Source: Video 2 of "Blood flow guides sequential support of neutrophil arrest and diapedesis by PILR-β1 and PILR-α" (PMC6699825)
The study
The authors made mice lacking one of two related neutrophil surface receptors, PILR-α (inhibitory) or PILR-β1 (activating), both described as binding partners of CD99, a protein on endothelial cells. They test whether these receptors play a part in how leukocytes leave the blood in inflamed tissue.

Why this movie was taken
It is the representative recording for PILR-α-/- mice, one of three matching videos (wild type, PILR-α-/-, PILR-β1-/-). TNF-α was injected into the scrotum of a male mouse; 2 h later the cremaster muscle was exposed and a small venule (20–40 µm wide vessels were chosen) was filmed by intravital microscopy. Single greyscale panel; no fluorescent marker is mentioned and the image looks like transmitted light (our reading of the frames). Scale bar 20 µm. 302 frames; the frame interval is not given and no clock is printed.

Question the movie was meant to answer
How do leukocytes behave in and around an inflamed venule when PILR-α is missing (rolling, adhesion to the vessel wall, extravasation)?

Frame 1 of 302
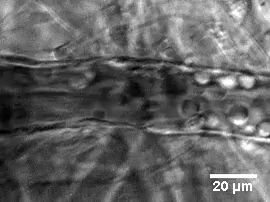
The system is a cremaster venule about 30 µm wide, where TNF-α has had at least two hours to activate the endothelium. From other work, TNF-α makes endothelial cells display selectins, which let passing leukocytes tether and roll, and ICAM-1 and chemokines, which let leukocyte β2 integrins arrest them. Arrested cells then crawl and squeeze between endothelial cells, a step in which CD99 takes part. Neutrophils here lack the inhibitory receptor PILR-α, whose loss has elsewhere been linked to stronger integrin activation. The movie therefore asks whether removing this brake shifts the balance among rolling, firm adhesion and exit.

Recruitment is already under way: rounded cells about 6–9 µm across, the size of leukocytes and most likely neutrophils at this stage, line both walls of one stretch of the venule. Elsewhere the lumen is mostly smeared by streaming red cells, with only an occasional leukocyte-like outline. The sharply resolved cells must be moving much more slowly than the blood, but one frame cannot separate slow rolling from arrest. Most still look round rather than spread, and some may sit on the near or far wall. A few rounded bodies just outside the wall could be emigrated leukocytes, though nothing yet shows them crossing.

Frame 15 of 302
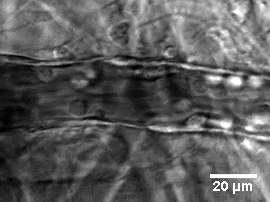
Leukocytes are now distinguishable by how tightly they hold the endothelium. The loosest are rolling: two rounded cells projected over the mid-lumen, probably on the near or far wall, each advance about 15–18 µm over 9–12 frames in the same direction, which is presumably downstream. In the crowded stretch, the three cells along one wall and a bright cell on the opposite wall creep only 2.5–5 µm that way over the 14 frames. They stay mostly round, which fits slow rolling better than crawling. In other inflamed venules, E-selectin signalling through partly activated LFA-1 supports slow rolling (PMC5098908), but with no frame interval the true speed here is unknown.

Other cells have stopped. A granular cell at the wall holds its place while its bright neighbour creeps away, and a pair upstream and a round cell farther up the same wall also stay put, consistent with integrin-mediated arrest.

So the sharply outlined cells include both slow rollers and arrested cells. None visibly crosses the wall, and the bodies outside show no clear migration. Without the wild-type movie, this mix cannot be attributed to PILR-α loss.

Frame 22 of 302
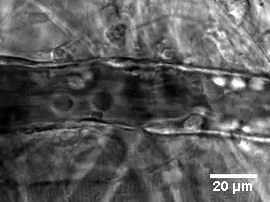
A rolling leukocyte now meets one already anchored to the wall. The rounded cell comes in over the mid-lumen, travels about 7–9 µm downstream and ends as a flattened cap over the granular cell. That granular cell keeps its place, jutting into the lumen so that the blood streaks bend around it; this supports the earlier reading of firm, integrin-mediated arrest. In other inflamed venules, adherent neutrophils catch passing ones through L-selectin binding PSGL-1. That could be happening here, but the cells may only overlap in projection, and the newcomer has not clearly stopped.

Upstream, two round leukocytes roll on in file, the leading one covering about 10 µm in seven frames. The bright cells in the crowded stretch creep only 2–4 µm, except one on the granular cell's wall, which stays still as its bright neighbour closes in. The upstream pair also remains arrested. Rolling and arrest therefore continue side by side, with no visible wall crossing or clear migration outside.

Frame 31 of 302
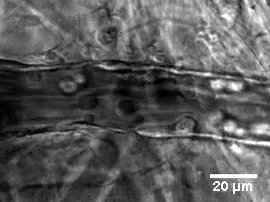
The granular leukocyte does not hold the newcomer for long. The cell that capped it slides past and moves about 10 µm into the space just downstream, where it becomes a diffuse, elongated profile reaching toward the wall. This weakens the capture reading: the contact was brief, or the cells only overlapped. It may be settling in the slower flow behind its neighbour, but a second out-of-focus cell could contribute to that shape.

Meanwhile, the two mid-lumen leukocytes each roll about 14 µm downstream in nine frames, correcting for a shift of the whole muscle. In the crowded stretch, two bright cells on the opposite wall creep only 2–3 µm, while the third leaves the field. A bright cell on the granular cell's wall closes in on its nearly stationary neighbour. The granular cell and upstream pair keep their places, consistent with continued integrin-mediated arrest. No leukocyte visibly crosses the wall, and the bodies outside stay put.

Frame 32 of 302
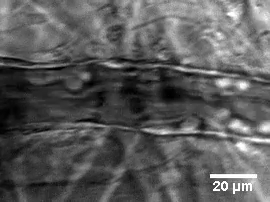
The whole muscle moves during this single-frame step, probably a small twitch or breathing movement, while the leukocytes hardly change their behaviour. The vessel wall, the bodies outside it, the granular leukocyte and the arrested upstream pair all shift together by about 2.5 µm. The granular cell and the pair therefore still hold their places on the endothelium, which fits continued integrin-mediated arrest. The granular cell's lost texture and flatter look reflect a change of focus, not spreading or departure.

Relative to the wall, the leading mid-lumen leukocyte advances roughly 2 µm, consistent with its earlier rolling pace. The bright cells stay within about 1 µm of their places, too little to separate slow rolling from arrest. The pale profile downstream of the granular cell now resolves more clearly into two lobes, which makes two overlapping leukocytes more plausible, although one deformed cell remains possible. No cell visibly crosses the wall.

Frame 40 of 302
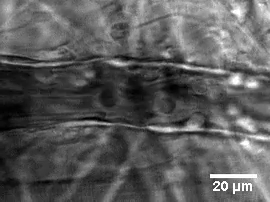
The two mid-lumen leukocytes are no longer rolling alike. After correction for tissue motion, the leader advances about 10 µm in eight frames, while the follower manages only about 2–3 µm, so their gap widens from roughly 15 to 24 µm. The follower had kept pace before, so its bonds to the endothelium are probably outlasting those of the leader. In other venules, chemokine-driven integrin activation slows rollers in this way before arrest, but it has not stopped for good.

The pale profile beyond the granular cell separates: one part rounds up and creeps about 2–3 µm downstream while the other stays, which favours two leukocytes over one deformed cell. On the opposite wall, the rear bright cell still gains slightly on its neighbour. The granular cell and upstream pair hold. Two thinly outlined bodies of leukocyte size also stay put between the crowded walls, perhaps adherent to the near or far endothelium, or already outside it; projection cannot tell. No wall crossing is visible.

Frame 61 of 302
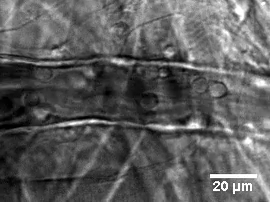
The two mid-lumen leukocytes keep diverging because the leader's hold on the endothelium loosens while the follower stays a slow roller. The leader slides past the granular cell, apparently speeding up to about 3 µm per frame, and leaves downstream. The follower travels about 17 µm in 21 frames at an even pace, so its earlier slowing was a pause, not the start of arrest. Dissociating selectin bonds, with too little integrin activation to stop the cell, would probably produce both outcomes.

Crowding shifts along the vessel. The rear bright cell on the wall opposite the granular cell rolls about 10 µm and its neighbour leaves, while two or three new leukocytes roll in upstream at about 1 µm per frame.

The granular cell and the upstream pair stay arrested. The two thinly outlined bodies, now sharply focused as round cells, drift only 1–2 µm, which favours firm adhesion, though their depth relative to the wall remains unresolved. No wall crossing is visible.

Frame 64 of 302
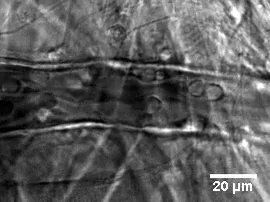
The TNF-α-inflamed venule keeps delivering rolling leukocytes past cells that are already arrested, and the rollers differ in how firmly the endothelium holds them. Measured against the wall, because the muscle shifts by about 2 µm, the follower in the mid-lumen advances roughly 3–4 µm in three frames. A round leukocyte farther upstream covers about 8 µm, so it is gaining on the follower, and another comes into view behind it. The faster cell probably has fewer or shorter-lived selectin bonds, though a different position in the flow could contribute. The bright cell at the wall opposite the crowded upper side creeps only 2–3 µm.

The two round, touching cells show no measurable movement relative to the wall, strengthening the case for firm adhesion; their changing sharpness reflects focus. The granular leukocyte also holds. A granular round body outside the vessel stays put and could be an emigrated leukocyte or a resident tissue cell. No wall crossing is visible.

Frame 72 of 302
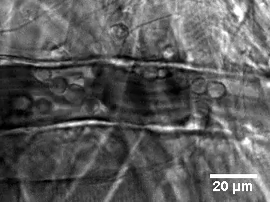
The same stretch of venule that sped up the leader now speeds up the follower, so local flow probably matters as well as each cell's own bonds. Corrected for tissue motion, the follower covers about 18–20 µm in eight frames, more than twice its earlier pace, and reaches the gap between the touching pair and a bright wall-attached profile. Adherent cells narrow the lumen there, which could raise shear and shorten selectin bonds. This weakens the earlier view that the leader simply held on less tightly.

Upstream, leukocytes gather into a loose cluster as faster rollers close on slower ones: one advances about 19 µm while the cell ahead manages about 11 µm. The bright cell near the opposite wall creeps until frame 69, then is gone from its place; a similar profile roughly 15 µm downstream suggests release and re-tethering, but its identity is uncertain.

The touching pair stays adherent and round, with no crawling or wall crossing visible.

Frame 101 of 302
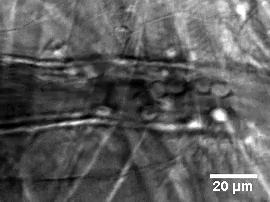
The venule wall slows several arriving leukocytes, but the clearest new hold proves brief. Near the upstream end, one round cell keeps its place at the wall throughout; a second rolls up, stalls against it from about frame 91 to 97, then slides past at roughly 4–5 µm per frame and is about 15 µm farther on by frame 101. The neighbour may have obstructed it or caught it weakly, or both may sit on endothelium rich in ICAM-1 and chemokine; whichever applies, integrins did not secure the newcomer there.

On the opposite wall, a bright leukocyte decelerates from about 2.5–3 to 0.6 µm per frame, as integrin bonds probably take over from selectins. Others from the loose cluster roll on and bunch just behind the touching pair. That pair holds, its downstream member slightly more oval, perhaps from early spreading or shear.

The follower crosses the gap beside the pair at about 1.5 µm per frame, slower than its approach, and speeds to about 3–4 µm per frame only beyond it, as it leaves; this weakens my narrowing-and-shear explanation. No wall crossing is visible.

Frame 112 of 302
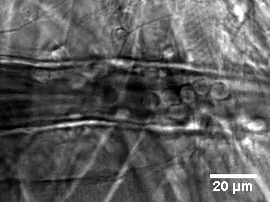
The adherent pair now becomes the downstream end of a small cluster because rollers stall behind it. The nearest one advances about 5 µm, reaches the pair by frames 103–105 and then hardly moves, making a row of three. The cell behind it also nearly stops, while another beside that cell slows from roughly 1.5 to below 1 µm per frame. The pair may catch rollers through L-selectin and PSGL-1, or simply obstruct them while chemokine-driven integrins engage the endothelium; whether the third cell is arrested for good is not yet clear. Upstream, the cell that slid past the round one slows again, to below 1 µm per frame, as it reaches the arrested pair on the upper wall.

Not every roller is caught. The bright cell below the pair passes, covering about 14 µm while slowing from roughly 2 to 1 µm per frame. The bright leukocyte I thought was shifting to integrin bonds still rolls about 8 µm, so it remains a slow roller.

With sharper focus the pair's downstream cell looks round, so its oval outline was probably not spreading. No crawling or wall crossing is visible.

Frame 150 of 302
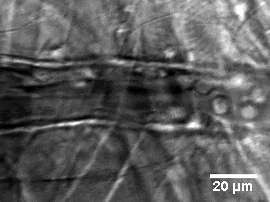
The cluster disperses because most of its leukocytes were only transiently held. The pair itself splits: its downstream member creeps about 4 µm by frame 131, then speeds up from roughly 0.2 to 1 µm per frame. It ends about 16 µm from its starting place, still round. I called that cell firmly adherent; it now looks like a slow or pausing roller whose integrin bonds were probably never fully stabilised. The third cell, which had stalled behind the pair, also moves on, most likely sliding past the upstream member, so the row of three was a brief hold-up.

The upstream member still appears in place as a faint outline at frame 150, though focus hides it at times. A granular cell at the wall farther upstream also holds. Later leukocytes pass at about 1–2 µm per frame, including one along the wall, and few queue behind them. Losing PILR-α therefore does not make every paused cell arrest here, but only the wild-type comparison could show an altered balance. No wall crossing is visible.

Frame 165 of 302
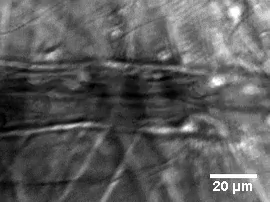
The venule still holds one leukocyte firmly while its neighbours roll. The pair's upstream member stays within about 1 µm of its place through frame 163, still round, so its probable integrin-mediated arrest outlasts its partner's departure. A granular leukocyte rolls up along the upper wall at about 1 µm per frame, overlaps it from about frame 157 and is slipping past it by frame 163, so contact with an adherent cell is again not enough for lasting capture.

The same happens on the opposite wall. The slow roller there reaches the bright anchored profile, rides up onto it by about frame 158, and by frames 164–165 appears as an arch from its top toward the wall about 8 µm beyond, probably drawn out by flow while bonds still hold it; defocus could exaggerate the stretch.

Just downstream, a round leukocyte accelerates from roughly 1.3 to 2.5 µm per frame and leaves, probably as its selectin bonds shorten. A bright cell nearer the upper wall creeps about 7–8 µm. New rounded cells enter upstream, while the granular cell at the wall there holds. Tissue movement and defocus at frame 165 blur the arrested cell, and no wall crossing is visible.

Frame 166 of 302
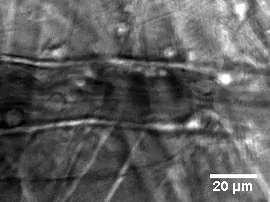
The system's behaviour is essentially unchanged over this single-frame step, because nearly all the displacement belongs to the muscle, probably from breathing or a twitch. The vessel walls, the rounded bodies outside them and the bright profile on the lower wall all shift together by about 3 µm. The very bright cell near the opposite wall, which is the granular roller that has now slipped past the arrested member of the pair, moves with them to within about 1 µm; one frame cannot separate slow rolling from arrest.

The focus also recovers, so several round leukocytes upstream become visible again. They were probably already in the lumen and do not represent a burst of recruitment. A faint round outline about 9 µm across also reappears in the lumen, roughly across from the bright profile on the lower wall. It lies where the pair's upstream member was, and the roller that overlapped it is already about 8 µm farther on, so that member has most likely kept its adhesion. The arch over the lower-wall profile persists, brightest at its downstream end, as its roller passes on. No wall crossing is visible.

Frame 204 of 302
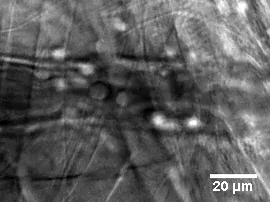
Rolling still dominates, and the endothelium brakes neighbouring leukocytes unequally. Two round cells enter side by side at about 2 µm per frame by frame 185; one then slows to about 1.2 µm per frame, while the other keeps its pace and overtakes it. Unequal selectin bond lifetimes or integrin engagement probably split them, though their depth in the flow may differ. Along the upstream upper wall, a bright newcomer slows from about 2.5 to 0.3 µm per frame just beyond the round cell that still holds there, consistent with patchy adhesion.

On the opposite wall, a roller follows the endothelium downstream at about 1.2 µm per frame, closing on the anchored profile, which holds, while the leukocyte that rode over it creeps on at about 0.4 µm per frame. The very bright cell travels about 18 µm and nearly leaves, so it was a slow roller. The faint outline persists through frame 198, but another cell pauses beside it around frames 186–190, so replacement is possible.

A round body about 8 µm wide just outside the upper wall sharpens gradually in one place, clear by about frame 191. It follows no path out of the vessel, so refocusing explains it better than emigration. No crossing is visible.

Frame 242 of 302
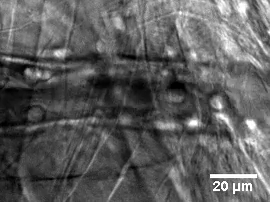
The endothelium holds a few leukocytes firmly while selectin-dependent rolling probably carries most others past them. On the lower wall, a bright roller creeps at about 0.5 µm per frame until frame 217, then rides up over an anchored bright cell and speeds to roughly 1.5 µm per frame. A second roller takes the same path and has passed by about frame 240. The anchored cell stays put, so contact again fails to secure newcomers; being lifted toward faster flow may have weakened their bonds.

A third leukocyte on that wall, farther upstream, brakes for longer: it slows from about 1.2 to 0.25 µm per frame near frame 222 and then covers only 4–5 µm. Integrins probably share its load, but it has not arrested.

In the mid-lumen, both round cells move on. The leader averages about 1.8 µm per frame; the follower starts near 0.5 and rises to 1–2 µm per frame, and another roller trails them.

Upstream at the upper wall, the round cell keeps its place while two or three others arrive from about frame 228 and crowd around it. The round body outside hardly moves, which does not support active migration there. No wall crossing is visible.

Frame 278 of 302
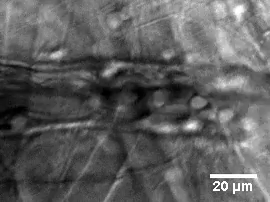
Most leukocytes still roll through, and the row at the upstream upper wall proves short-lived. Its newcomers move on by about frames 250–266, while the round cell they gathered around keeps its place. The renewed crowding I noted was therefore mainly a temporary hold-up beside one firmly adherent cell.

On the lower wall, the slow leukocyte keeps creeping, about 9–10 µm over the interval at roughly 0.25 µm per frame, well below the pace of the rollers passing it. The compact bright profile downstream stays fixed, consistent with integrin-mediated arrest; the longer one beside it merges with the bright wall line seen since the start and may be wall rather than a cell.

In the mid-lumen, the two round cells leave at roughly 1.6–2.6 µm per frame. Of the next two, nearly level at frame 262, one moves first at about 2.5 µm per frame, then nearly stops at about 0.3 µm per frame over frames 269–276 before moving on, while its neighbour accelerates past it to almost 3. Rolling speed thus varies within a cell's passage, probably as selectin bonds form and break. An elongated bright profile along the downstream upper wall shows two lobes by frames 277–278, so two overlapping cells are likelier than one spreading. Bodies outside barely move, and no wall crossing is visible.

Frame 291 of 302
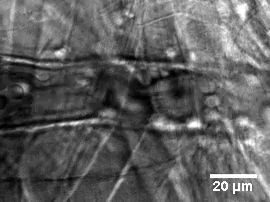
Leukocytes are still being slowed and delivered along the PILR-α-deficient venule, but few stop. The clearest braking is at the lower wall: a leukocyte arriving upstream at roughly 4–6 µm per frame slows by about frame 285 to 1–2 µm per frame and follows the endothelium. Newly formed selectin bonds probably cause this, perhaps with partial integrin engagement, although it has not arrested. Ahead of it on the same wall, the slow leukocyte still creeps only about 3 µm over the interval.

In the mid-lumen, the leading round cell leaves at about 2.2 µm per frame. The next slows from about 2 to 1.3 µm per frame, so another leukocyte catches up and both travel nearly abreast past the compact anchored profile, which stays fixed. The round cell at the upstream upper wall also holds, consistent with firm adhesion, and a faint outline is again visible near the former pair's site.

Along the downstream upper wall, the two-lobed bright profile becomes one compact profile by about frame 282, as expected if two cells overlap rather than one spreading, and then creeps only about 3 µm. Bodies outside keep their places, and no wall crossing is visible.

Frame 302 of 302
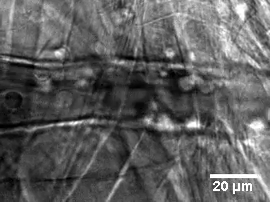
Leukocytes are still rolling when the recording ends, and several brake next to cells already held by the endothelium. The lower-wall roller slows from about 2.3 to 0.8 µm per frame as it comes up behind the slow leukocyte, which itself has crept about 4 µm toward the compact anchored profile; that profile stays fixed. Upstream, another slows from about 1.5 to 0.5 µm per frame beneath the round cell still holding near the upper wall. Downstream, a bright cell, resolved from about frame 296, slows to about 0.5 µm per frame until it touches or overlaps a stationary round leukocyte at the former pair's site, perhaps the pair's upstream member. Selectin bonds and partial integrin engagement probably slow these cells, though sheltered flow could contribute; none has proved lasting arrest.

The two abreast rollers separate after frame 295: the one farther from the lower wall accelerates to about 4 µm per frame, while its neighbour continues more slowly along the wall, consistent with flow depth mattering.

Bodies outside stay put, and no wall crossing is visible. This recording thus shows abundant rolling with patchy adhesion, but attributing that balance to PILR-α loss needs the wild-type comparison.

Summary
TNF-α-activated endothelium slows passing leukocytes, in other work first through selectins and then through chemokine-activated integrins binding ICAM-1. In this PILR-α-deficient venule, recruitment is already under way at frame 1, and no interval is given, so frames are the only clock. Most leukocytes roll at roughly 0.5–3 µm per frame, often changing speed within one passage (frames 40–72, 262–280). A few hold fast: a round cell at the upstream upper wall stays within about 2 µm from frame 1 to 302, and the pair just downstream of it also keeps its site. The granular lower-wall cell holds, its site later marked by a compact bright profile fixed through frame 302.

Other holds prove temporary. A newcomer stalls beside the upstream round cell for only a few frames (91–97). Rollers stall behind a round adherent pair (frames 101–112). That pair's downstream member, in place since the early frames, creeps away by frame 131 and speeds up, while an outline at the upstream member's site recurs to the end. Rollers ride over the anchored lower-wall profile without being kept (frames 155–170, 217–240). One lower-wall cell slows to about 0.25 µm per frame from frame 222 and still creeps at frame 302. Bodies outside the vessel barely move.

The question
The movie answers partly. Without PILR-α, leukocytes still roll abundantly throughout, and some adhere firmly; the upstream round cell (frames 1–302) and the granular cell (frames 1–70) show this best. Many pauses end in release (frames 91–101, 112–150, 242–278), so loss of this inhibitory receptor does not make every slowed cell arrest here.

Extravasation remains unresolved. No crossing is visible, but focus changes, projection and the unknown duration could hide or miss it, and the bodies outside are unidentified. The single matching wild-type recording also shows both rollers and wall-held leukocytes, so this mixture is not peculiar to the mutant. Whether rolling, adhesion or exit is altered needs counts and velocities from many venules per genotype.

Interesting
1. *One long-lived arrest site.* The same round cell apparently stays at the upstream upper wall throughout, and newcomers pause or slow beside it (frames 91–97, 184–216, 228–250, 291–302). Endothelium there may be rich in ICAM-1 or chemokine, or the cell may obstruct or shelter others. Persistence is fairly certain, the cause is not. Labelling ICAM-1 and chemokine while tracking cells and flow velocity would test it.

2. *Late release and brief queues.* One apparently adherent cell lets go after more than 100 frames (about 112–150), and rollers stall behind or ride over neighbours without lasting capture. Integrin bonds may not have stabilised, or neighbours may merely obstruct. The release is well supported, the mechanism speculative. Antibodies against L-selectin, PSGL-1 or LFA-1, plus an integrin-activation reporter, could separate these.

3. *A lower profile at one arrest site.* The granular cell bulges into the lumen at frame 40; its base then brightens and its outline fades, though it is still recognisable at frame 70, and by frame 101 only a brighter, lower profile remains, lasting to frame 302. The focal plane drifts over the same period, so this could be focus, spreading, early entry into the wall or replacement. Confidence is low; confocal imaging with Ly6G and endothelial-junction labels would decide.

